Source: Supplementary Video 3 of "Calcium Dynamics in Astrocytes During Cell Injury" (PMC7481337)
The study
The authors use a short-pulse laser to kill a single cultured astrocyte (photolysis) and film calcium and cell behaviour in the undamaged astrocytes around it.

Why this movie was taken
It shows primary mouse astrocytes expressing Salsa6f, a fusion of GCaMP6f (green, brighter when calcium rises) and tdTomato (red, insensitive to calcium). One panel, fluorescence only. Colour appears to encode the green/red ratio, from blue (low) through green and yellow to red (high), as on the bar at right; brightness follows fluorescence intensity. Bleaching of the red channel can also shift the colour. The target cell is not marked in the frames supplied. No clock or scale bar is visible; the paper used intervals of 2 s or about 2 min, and which applies here is unsure. About 311 distinct images, apparently each repeated.

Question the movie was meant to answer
What does the calcium signal do in the surrounding astrocytes before and after one cell is killed?

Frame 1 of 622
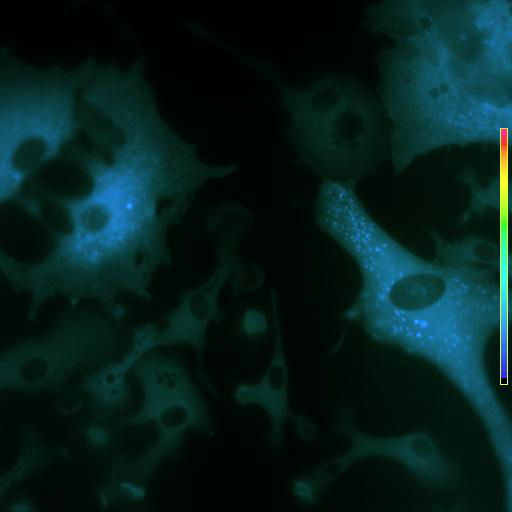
These are cultured primary mouse astrocytes, some broad and flat, others elongated with long processes, growing as a patchy layer with bare gaps between cells. An astrocyte normally keeps cytosolic calcium very low: pumps push it out of the cell and into the endoplasmic reticulum, ready for release through IP3 receptors. In other work, injured cells leak ATP, which acts on neighbours' purinergic receptors to trigger that release, and IP3 can also pass through gap junctions. Killing one cell tests whether its neighbours hear of the death, and how far and how long they respond.

For now the astrocytes look at rest. The Salsa6f ratio sits low on the scale in every cell, with no wave or hot spot, and no cell is obviously ruptured. The differences in brightness between cells mostly reflect how much sensor each one makes. The oval nuclei stand out dark because Salsa6f is largely kept out of them, while some other dark holes, especially in the large multi-holed cell, may be vacuoles. The elongated cell carries many bright, very low-ratio puncta around its nucleus and along its process; these are probably lysosomes, where acid dims GCaMP6f but spares tdTomato, rather than calcium events.

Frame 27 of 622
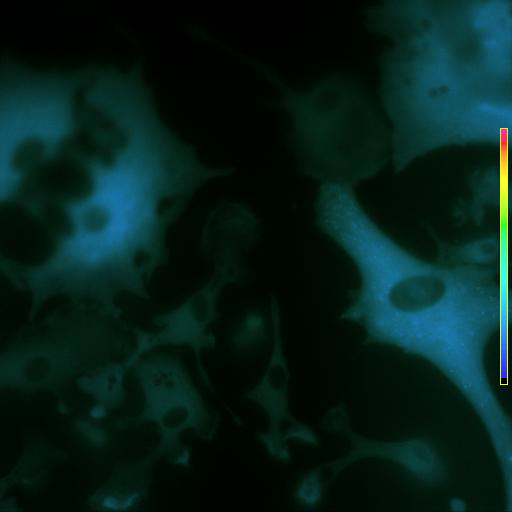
Some of the astrocytes on the right fire brief calcium transients, probably spontaneous ones, since no cell has visibly ruptured. At frame 13 the Salsa6f ratio is up in the broad upper-right cell and in the far process of the elongated cell. At frame 15 the broad cell is already falling, while the rise in the elongated cell has spread through its body to the opposite process; by frame 17 both are nearly back to baseline. The small cell beside the elongated one peaks around frame 21 and recovers by about 29. The large multi-holed cell stays low, so this is not a field-wide wave. ER release through IP3 receptors, carried along the cytosol and followed by pump clearance, would fit, but an off-screen trigger cannot be excluded.

The small lower cells meanwhile extend and withdraw ruffled edges. The interval remains unsure: that much remodelling seems too much for 2 s, but catching a calcium front inside one cell seems too fast for 2 min. The puncta fade as other fine detail blurs, so this is probably focus drift, not lysosome loss.

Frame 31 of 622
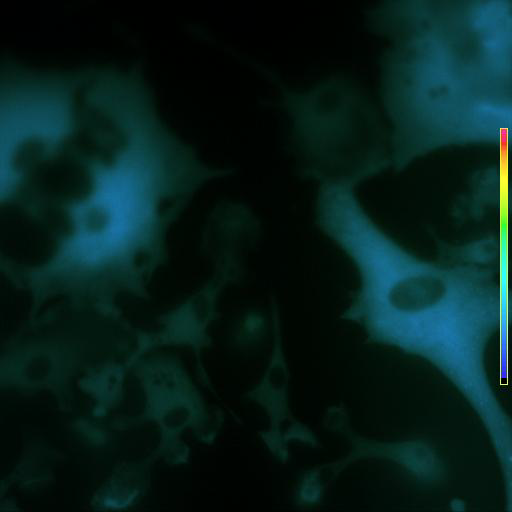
The astrocytes are back at calcium rest. The Salsa6f ratio stays low in the broad upper-right cell, the elongated cell and the small cell beside it, all of which had fired or shown a rise earlier, so pumps are presumably holding cytosolic calcium down between transients. No cell has ruptured and no wave crosses the field, so this still reads as baseline before any visible injury.

The elongated cell's puncta vanish in a single step, just as nuclear and cell edges blur throughout the culture, and they remain faint as the edges partly sharpen again. That supports focus drift over organelle loss, and the slight shift in ratio that comes with the blur should not be read as a calcium change.

The small lower astrocytes keep reshaping their ruffled margins over these few frames, probably through actin turnover, with no accompanying calcium rise visible. Their motility therefore continues at resting calcium, at least at this sampling.

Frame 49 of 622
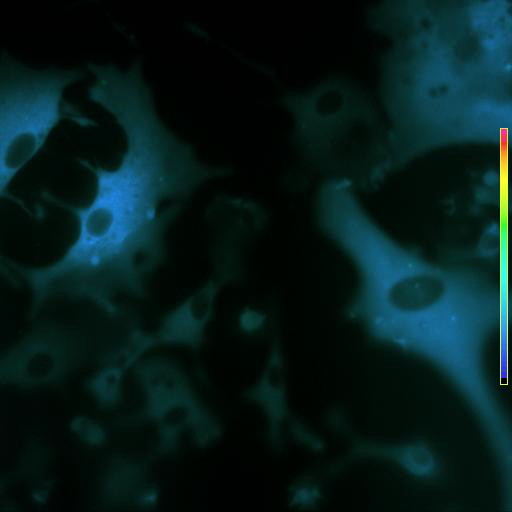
The astrocytes stay at calcium rest. Salsa6f ratio remains low throughout, with no transient in the cells that fired earlier, no wave and no ruptured cell, so neither injury nor a response to it is visible yet.

The large multi-holed astrocyte, however, changes shape strongly. Two oval nuclei keep a faint signal, so it may be binucleate, or two overlapping cells. The bigger compartments are almost black and exclude the sensor more completely than the nuclei do, which fits fluid-filled vacuoles, though gaps opening through a thin, spread cell would look similar.

These compartments really widen and join. Their dark area rises from about 4,700 to 10,900 pixels between frames 33 and 49, fastest before frame 45, as wavy outlines become smooth and the cytoplasmic strips between them thin to threads. Focus does rise from frame 33 to about 37, because the small lower cells blur, but growth continues while the cell's nuclei stay sharp, and the left nucleus is pushed aside. Vacuole swelling and fusion, or opening of holes under tension, would both fit. It precedes any visible injury. A few puncta reappear in the elongated cell, again arguing against organelle loss.

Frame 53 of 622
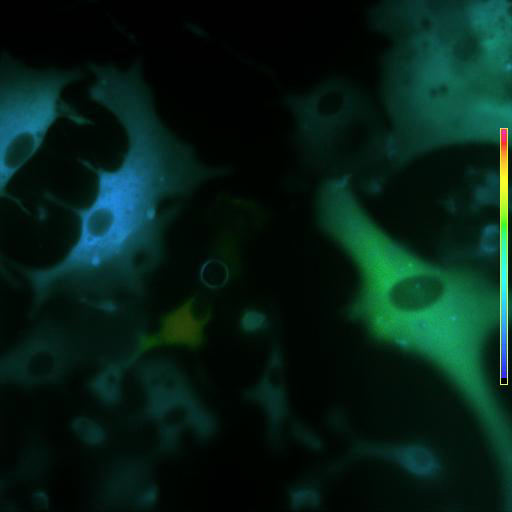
Injury has probably just happened: a sharp ring appears by frame 51 along the small astrocyte between the multi-holed and elongated cells, between its nucleus and its ruffled end. It could be a laser-made bubble or membrane bleb, or a target mark. That astrocyte is the likely victim. Its Salsa6f ratio jumps on both sides of the ring, keeps climbing in the body through frame 53 and begins to advance into its thin process, as expected if calcium enters through torn membrane or leaves broken stores faster than pumps remove it. It still holds sensor, so death is not yet shown.

The elongated astrocyte peaks at frame 51, then falls partway by frame 53. The broad upper-right cell rises mainly on the side facing it, then settles to a weaker, more even elevation. The multi-holed cell also answers, but weakly: its margins near the victim rise at frame 51 and its far part at 53, as though a small signal crosses it. This fits ER release and reuptake. ATP crossing the gap is plausible, but thin contacts carrying IP3 cannot be excluded. The lower-left broad cell barely changes, so distance alone does not decide who responds; receptors or coupling probably differ.

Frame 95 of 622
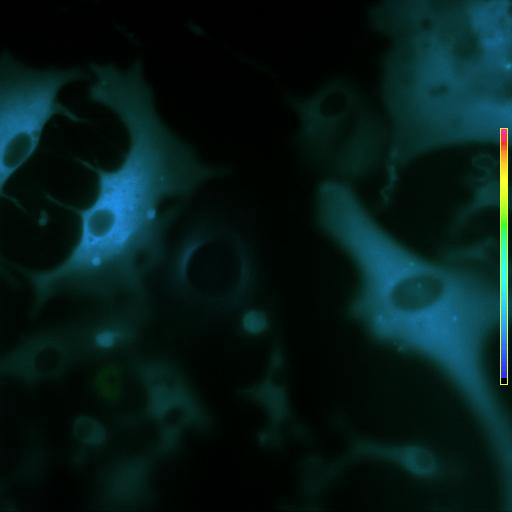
The targeted astrocyte has probably died by losing membrane integrity: Salsa6f fades from its body by frame 60 and is almost gone by frame 67, while the ratio stays high. Sensor leaking out through torn membrane fits better than calcium recovery. The ring grows steadily to nearly three times its first diameter by frame 95 and blurs, which rules out a fixed target mark and favours a swelling membrane bleb, though a persistent gas bubble remains possible.

A second small body at the far end of the victim's process fails next. The high ratio fills the process by frame 55, enters this body's near side at 57 and fills it by 59. It never recovers and dims through frame 95. Spread along the connecting process fits calcium or toxic contents passing through contact. The body shows small vacuoles but no clear nucleus, so it may be an attached neighbour or a distal lobe of the victim; its slower sensor loss favours a separate compartment.

The elongated, broad and multi-holed astrocytes are at low ratio by frame 60 and do not fire again, so their pumps and membranes appear intact. Near the failing body, a neighbour raises a ruffle around frames 81–88, perhaps probing the damage, but ruffling also preceded injury.

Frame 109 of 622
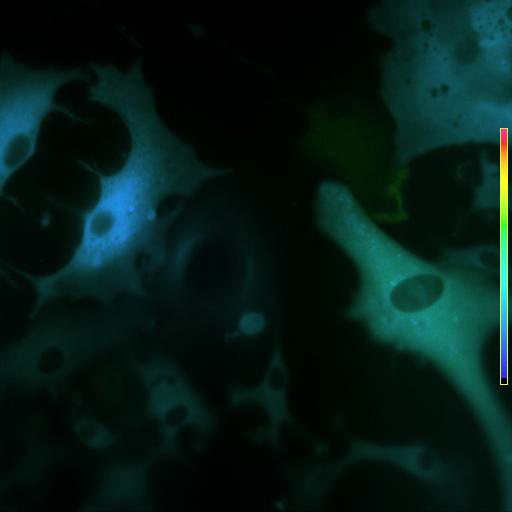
Astrocytes that answered the first injury fire again, so they still hold releasable calcium. By frame 104 the elongated astrocyte's Salsa6f ratio is highest beside its nucleus and in the adjoining process, while its far process is still low. By frame 107 the rise has filled that process as the perinuclear peak falls, and by frame 109 both are recovering. This fits IP3-driven ER release spreading through the cytosol, then pump clearance. The broad upper-right cell rises mainly in its lower outer part and recovers sooner. The multi-holed cell, farther away, gives a small rise only at frame 107, after the others, and is back by 109; that delay fits a signal spreading outward.

The faint cell between the broad and elongated cells behaves differently: its ratio jumps by frame 104 and stays high, and its dark nucleus fades from view by about 107. It may be a second laser target or a secondary casualty, signalling to its neighbours, but rounding out of focus could also hide the nucleus.

The earlier failing body loses nearly all its sensor, supporting death. Catching an internal calcium front suggests sampling faster than 2 min here.

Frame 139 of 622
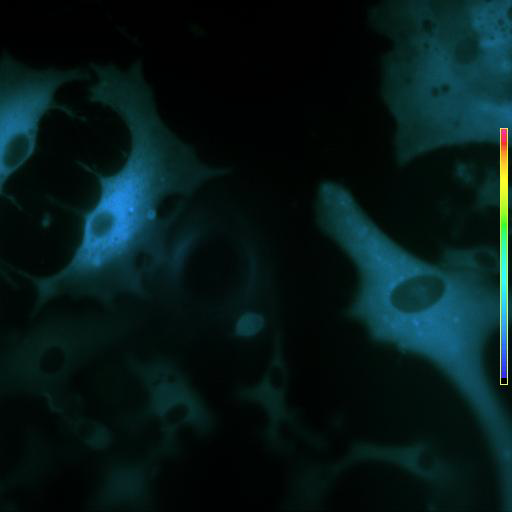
The faint astrocyte between the broad and elongated cells has probably died by rupture. Its Salsa6f dims by frame 114, is almost gone by 119 and is undetectable by about 124, never passing through a low ratio while it is bright enough to read. A cell that had pumped its calcium back down should reappear as a faint, low-ratio body, but none does. Sensor leaking through torn membrane therefore fits better than recovery or the rounding out of focus considered earlier. Whether the laser or secondary damage killed it remains unclear.

The elongated astrocyte is back at low ratio by frame 114, and the broad and multi-holed cells are low too; none visibly fires again as the dying cell empties. The initial rupture may thus be the effective signal, with later leakage too slow or too dilute, or the survivors' receptors or stores may be temporarily refractory. A lower astrocyte ruffles at resting calcium, so its motility continues after both losses.

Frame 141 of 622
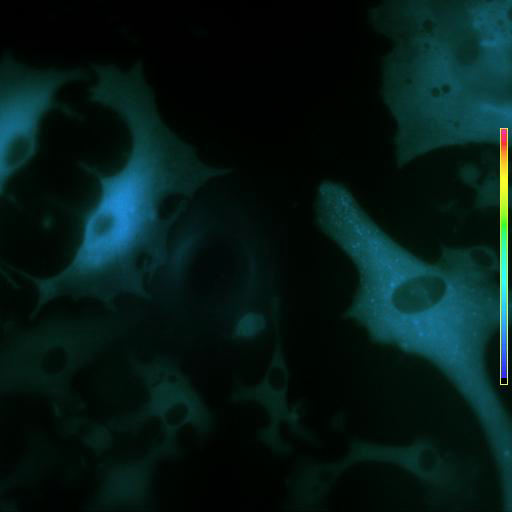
The surviving astrocytes stay at calcium rest. The Salsa6f ratio remains low in the elongated, broad and multi-holed cells, with no new transient or rupture, so the earlier losses are not driving any continuing response that can be seen here.

What changes is mainly the depth being viewed. The multi-holed astrocyte's nuclei blur and its puncta disappear, while its thin, spiky margin and the small lower cells sharpen, consistent with focus moving toward the dish. This astrocyte is therefore probably thick around its nuclei, thinning to a flat attached edge. Fine puncta reappear throughout the elongated cell, so these compartments, probably lysosomes, survived both calcium responses.

The multi-holed cell's dark compartments keep their size, within about 3 per cent, and their joined outlines despite the shift. When focus was last near the dish, before they widened, they were small and separate, so this supports real expansion rather than a change of viewing depth.

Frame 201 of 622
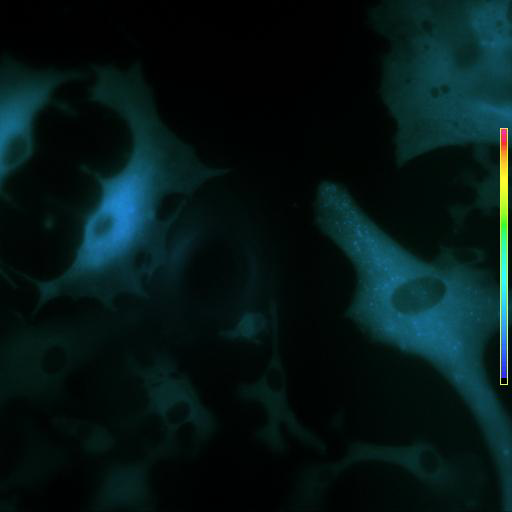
The surviving astrocytes have settled back into resting calcium while their edges keep moving, so the two deaths have not left a lasting calcium disturbance. Salsa6f stays at low ratio in the elongated, broad and multi-holed cells throughout this interval.

A lower astrocyte replaces its irregular lower margin with a blunt process by frames 181–201. The low-ratio lobe beside the dead victim's lingering ring shifts from compact to frilled, extending toward the victim's site from frame 151. Such reshaping suggests a living ruffle, probably actin-driven, rather than inert debris. Ruffling also preceded injury, so this need not be wound-seeking.

Beside the elongated cell, the small astrocyte's oval nucleus flattens between about frames 161 and 177 but can still be made out at 201. Its ratio does not jump, unlike in the ruptured cells, so the cell is probably reshaping and squeezing its nucleus rather than lysing. A nearby rounded lobe also shrinks away by about frame 151, probably a retracting protrusion.

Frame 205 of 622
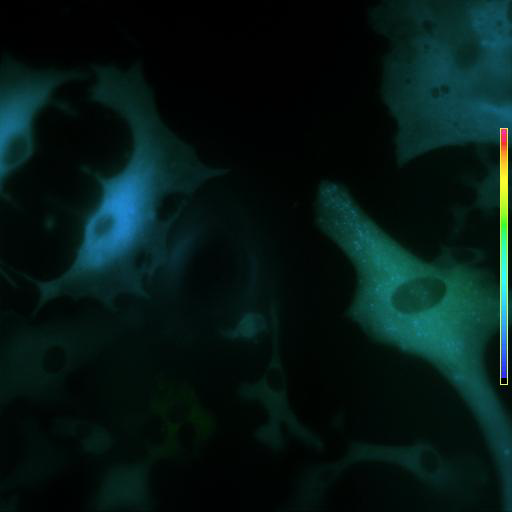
A third astrocyte, below the multi-holed cell, is injured and probably rupturing. By frame 203 its Salsa6f ratio jumps and its ruffled upper part dims out of view; by frame 205 the body has dimmed sharply and stays at high ratio. Calcium rising unchecked while sensor leaks through torn membrane fits, with faster loss than in the earlier deaths. It is probably a new laser target, though no ring marks it.

The multi-holed cell now gives its strongest response: the ratio rises across its body by frame 203 and is back to baseline by 205. Its earlier answers were much weaker, and this victim's closeness to it may have brought a stronger signal. The elongated astrocyte, farther away, is only beginning to rise at frame 203 and is higher across its body at 205, though well below its two earlier peaks. That delay fits ATP spreading outward across bare gaps, then ER release; in related work on an astrocyte line, cells farther from the dead one also peaked later (PMC9364045). Relay through unseen contacts remains possible. The broad upper-right cell shows no clear response.

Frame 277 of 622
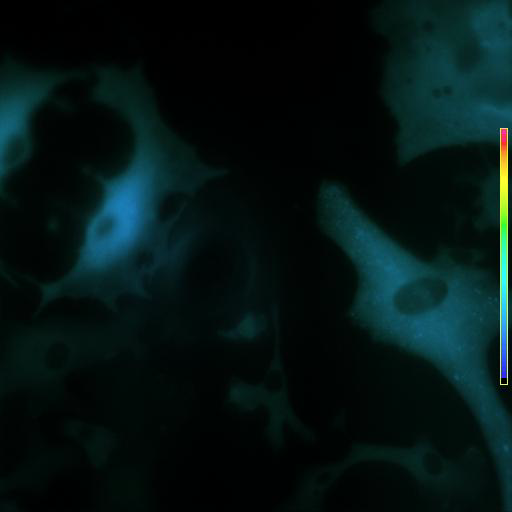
Another body, at the lower edge of the field and joined to the third victim by a short bridge, has probably died as a second casualty of that injury. It was still at low ratio at frame 205, but rises from about 209–211 and peaks near 217. It then dims steadily without recovering and is essentially gone by frame 277. The delay, after the bridge itself had turned high, repeats what happened at the far end of the first victim's process, so spread through contact is favoured. No nucleus is visible, so it may be an attached neighbour or a lobe of the victim, but it kept its sensor while the victim emptied. A separate laser pulse cannot be excluded. The third victim itself is almost undetectable by frame 217, supporting rupture.

The elongated astrocyte is back at low ratio by about frame 209, and slow leakage from the dying body evokes no transient in any survivor. A slight ratio rise around frames 243–260 appears together in many cells, including ones that never responded, so an imaging or medium change is likelier than signalling. The branched astrocyte near the lost cells curls and broadens a lobe toward the third victim's site from about frame 237, at resting calcium; this could be wound-directed or the ruffling already present before injury.

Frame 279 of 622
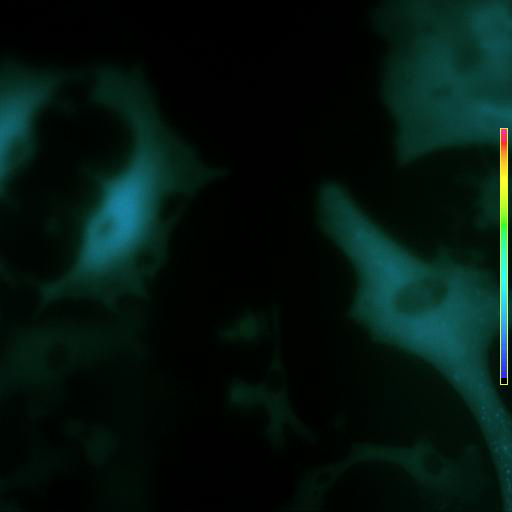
The surviving astrocytes remain at calcium rest; no cell fires or ruptures, but the scene is disturbed in a single step. The halo around the first victim's site and the veil beside the multi-holed cell vanish together, and most of their light is lost rather than spread into a blur. A swollen bleb, bubble or other debris has therefore probably detached or been washed away.

In the same image the Salsa6f ratio steps up in every cell, most strongly along the multi-holed cell's margin facing the lost halo. That gradient fits removal of low-ratio light that had overlain the cells. A smaller step elsewhere, even in cells that never answered an injury, points to a change in background or medium, although a slight shared calcium rise cannot be excluded. It does not look like the cell-by-cell responses that followed each injury.

Nuclei and edges blur at the same moment. The elongated astrocyte loses the puncta around its nucleus from view, while those in its far process become sharp. Its process therefore probably lies at a different height from its body, and the puncta, probably lysosomes, extend along it. The nearby living lobe also dims, which does not yet mean that it is leaking sensor.

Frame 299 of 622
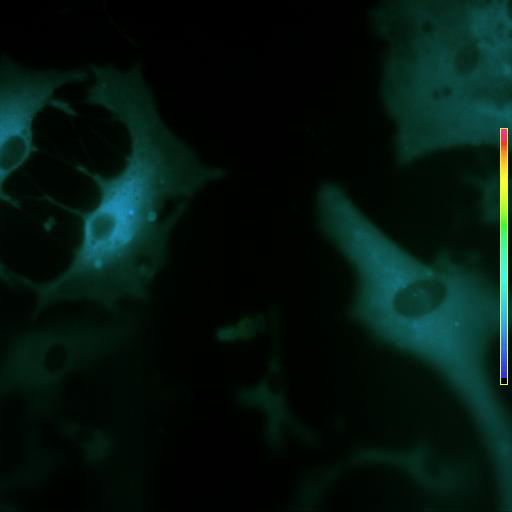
The surviving astrocytes stay at calcium rest. Salsa6f shows no local rise or spreading wave in the multi-holed, elongated or broad cells, and no new cell ruptures. The small shared step in ratio persists after the edges sharpen again at frame 281, so blur does not explain it; a lasting change in background or medium is likelier, with a faint shared calcium rise less likely.

The multi-holed astrocyte reveals more of its interior as focus reaches its nuclei. Its cytoplasmic partitions and fine threads are sharp by frames 296–299, when the small lower cells are blurred; at frame 282 its spiky margin was sharper but the partitions were faint. The partitions thus probably sit above the dish, which favours vacuoles over gaps in a flat sheet. Their return shows that the widened compartments are still partly divided. Small ring-like bodies near the right nucleus are probably vesicles, whether old or new is unclear.

The lobe by the first victim's site changes from compact to frilled and back, and looks slightly higher in ratio on one side. It is too dim to call this calcium entry. The halo there does not return with focus, confirming real loss of a bleb, bubble or debris.

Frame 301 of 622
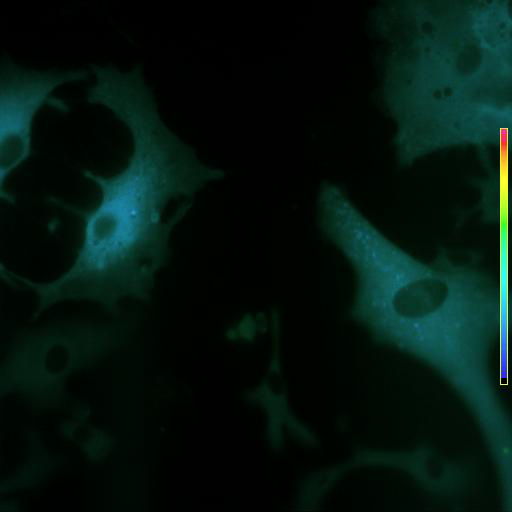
The surviving astrocytes stay at calcium rest: the Salsa6f ratio is low in the multi-holed, elongated and broad cells, and no cell newly ruptures. The abrupt change is focus stepping back toward the dish, so it reveals anatomy rather than activity.

The multi-holed astrocyte's threads and partitions fade together while its attached margin and the small lower cells sharpen, again placing those strands above the dish. Its dark compartments stay black, with clear outlines, even at this lower level. That tempers my preference for vacuoles, because holes through the cell bridged by overhead strands would look the same. The partitions' loss from view is not evidence of fusion.

The elongated astrocyte's puncta, probably lysosomes, reappear throughout its upper process and body, so they have persisted.

The lobe by the first victim's site now resolves into a cluster of rounded knobs. These could be membrane blebs or a folded ruffle, so whether it is still a healthy living protrusion is less certain than I suggested.

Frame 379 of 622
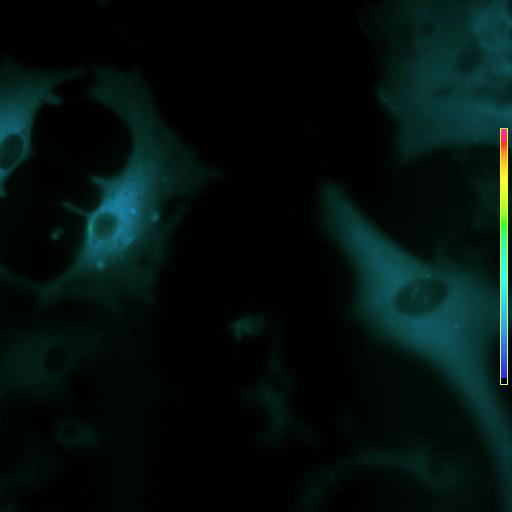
The surviving astrocytes hold resting calcium: Salsa6f has no transient or new rupture here, so the earlier deaths still leave no lasting calcium response. The small ratio elevation that all cells shared relaxes by about frame 341, again together, as expected of a field-wide change rather than signalling. A slightly higher-ratio rim beside the multi-holed cell's nuclei is thin and edge-bound, so channel misalignment is likelier than local release.

The broad cell raises a bright curved ruffle on the margin facing the second victim's vacated site from about frame 319 to 379, at resting calcium; it may be exploring that space, though ruffling also preceded injury.

Focus climbs gradually, so the elongated cell's puncta fade without implying lysosome loss. Specks sharpen over its nucleus instead, probably vesicles above it or in folds of its envelope. The multi-holed cell's perinuclear vesicles also sharpen, but its partitions show only as short stubs, leaving open whether the compartments are fully joined.

Near the third victim's site, a small irregular lobe becomes a compact oval around a dark centre by frame 327, then holds that form. It could be a rounding cell or a folded ruffle. The knobbed lobe at the first victim's site changes outline but keeps its sensor, which argues against rapid leakage.

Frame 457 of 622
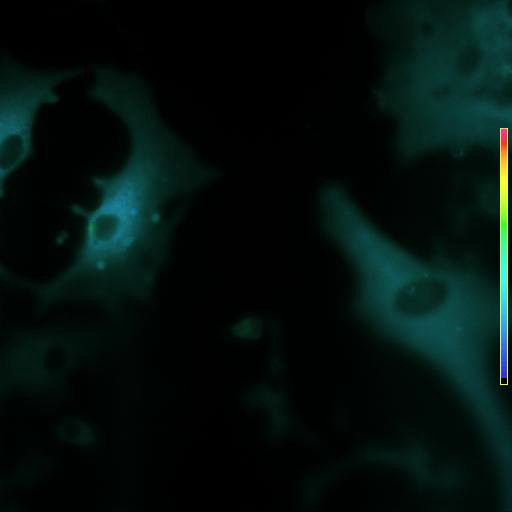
The surviving astrocytes stay at calcium rest while their thin edges keep remodelling. Salsa6f shows no local rise, wave or new rupture. The elongated and broad cells drift together toward a marginally higher ratio as they dim slightly; faster bleaching of tdTomato than of GCaMP6f would explain this better than a shared calcium rise.

The broad cell's margin facing the second victim's vacated site keeps raising ruffles, from a small fold at frame 405 to a frilled one at 419–445. In the bay between the broad and elongated cells, close to the small astrocyte there, a faint frilled fold appears by frames 405–431 and is gone by 444. By 457 a small projection stands on the broad cell's lower margin. These are probably short-lived actin ruffles; only the first lies next to vacated space, and ruffling also preceded injury.

The specks over the elongated cell's nucleus change from dots to a curved thread and back. Moving vesicles or a flexing membrane fold would fit better than fixed nuclear structures. The lobe at the first victim's site becomes smoother and more compact but keeps its sensor, which again argues against rapid lysis without proving it healthy.

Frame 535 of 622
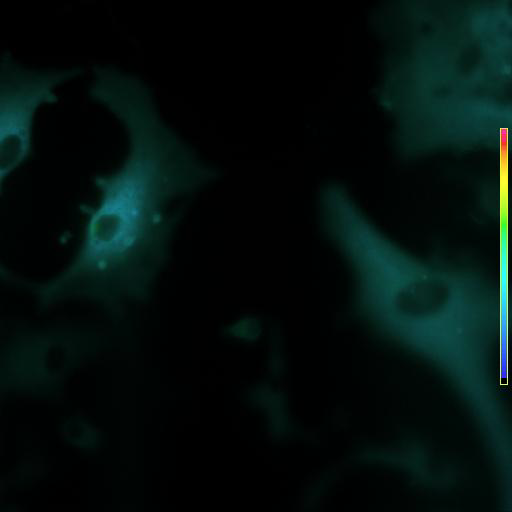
The surviving astrocytes remain at calcium rest, with no local rise, spreading wave or new rupture in any whole cell. The multi-holed cell shares the slow drift seen in the elongated and broad cells, its perinuclear cytoplasm dimming as its Salsa6f ratio edges upward. A gradual change shared by separate cells fits tdTomato bleaching faster than GCaMP6f better than a failure to clear calcium.

The multi-holed cell's vesicles and dark compartments keep nearly the same arrangement, so if those compartments are vacuoles they now swell very little. Its partition stubs change slightly in shape, but do not reconnect.

The broad cell's lower projection shrinks after frame 471 and is gone by 521, while its side margin, facing the second victim's vacated site, still carries a small fold around frames 509–535, consistent with repeated, probably actin-driven ruffling. The compact oval near the third victim's site loosens into a fainter, irregular outline, favouring a folded ruffle over a stably rounded cell, though defocus could contribute.

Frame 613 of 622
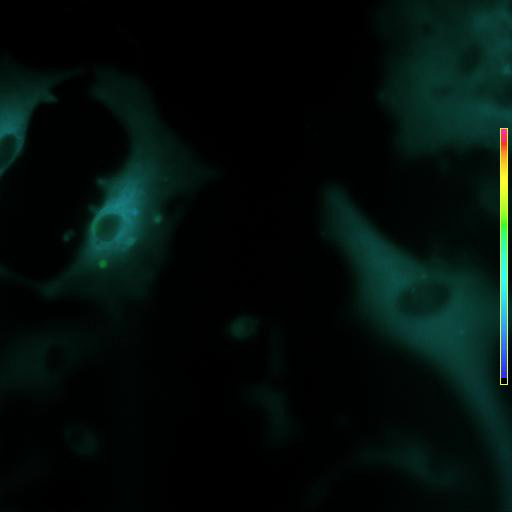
The surviving astrocytes stay at calcium rest as whole cells, but one small compartment in the multi-holed cell changes on its own. A round body below the right nucleus is already slightly higher in Salsa6f ratio than the cytoplasm at frame 535, climbs clearly by about 547–561 and is higher still by 597–613, while the cytoplasm around it remains low and nearby vesicles change much less. This local, stepwise rise is hard to explain by the general bleaching drift. It may be a sealed vesicle or bleb whose trapped sensor sees calcium leaking in with too little pumping to remove it, although loss of acidity could also brighten GCaMP6f. Because nothing spreads from it, it is probably isolated from the cytosol.

The left nucleus gradually shifts outward and looks narrower, as the dark compartments widen slightly further, so the cell is still reshaping internally. The lobe by the first victim's site rounds up but keeps its sensor. Near the third victim's site, the loosened outline regains an oval form with a darker centre, weakening my preference for a folded ruffle there.

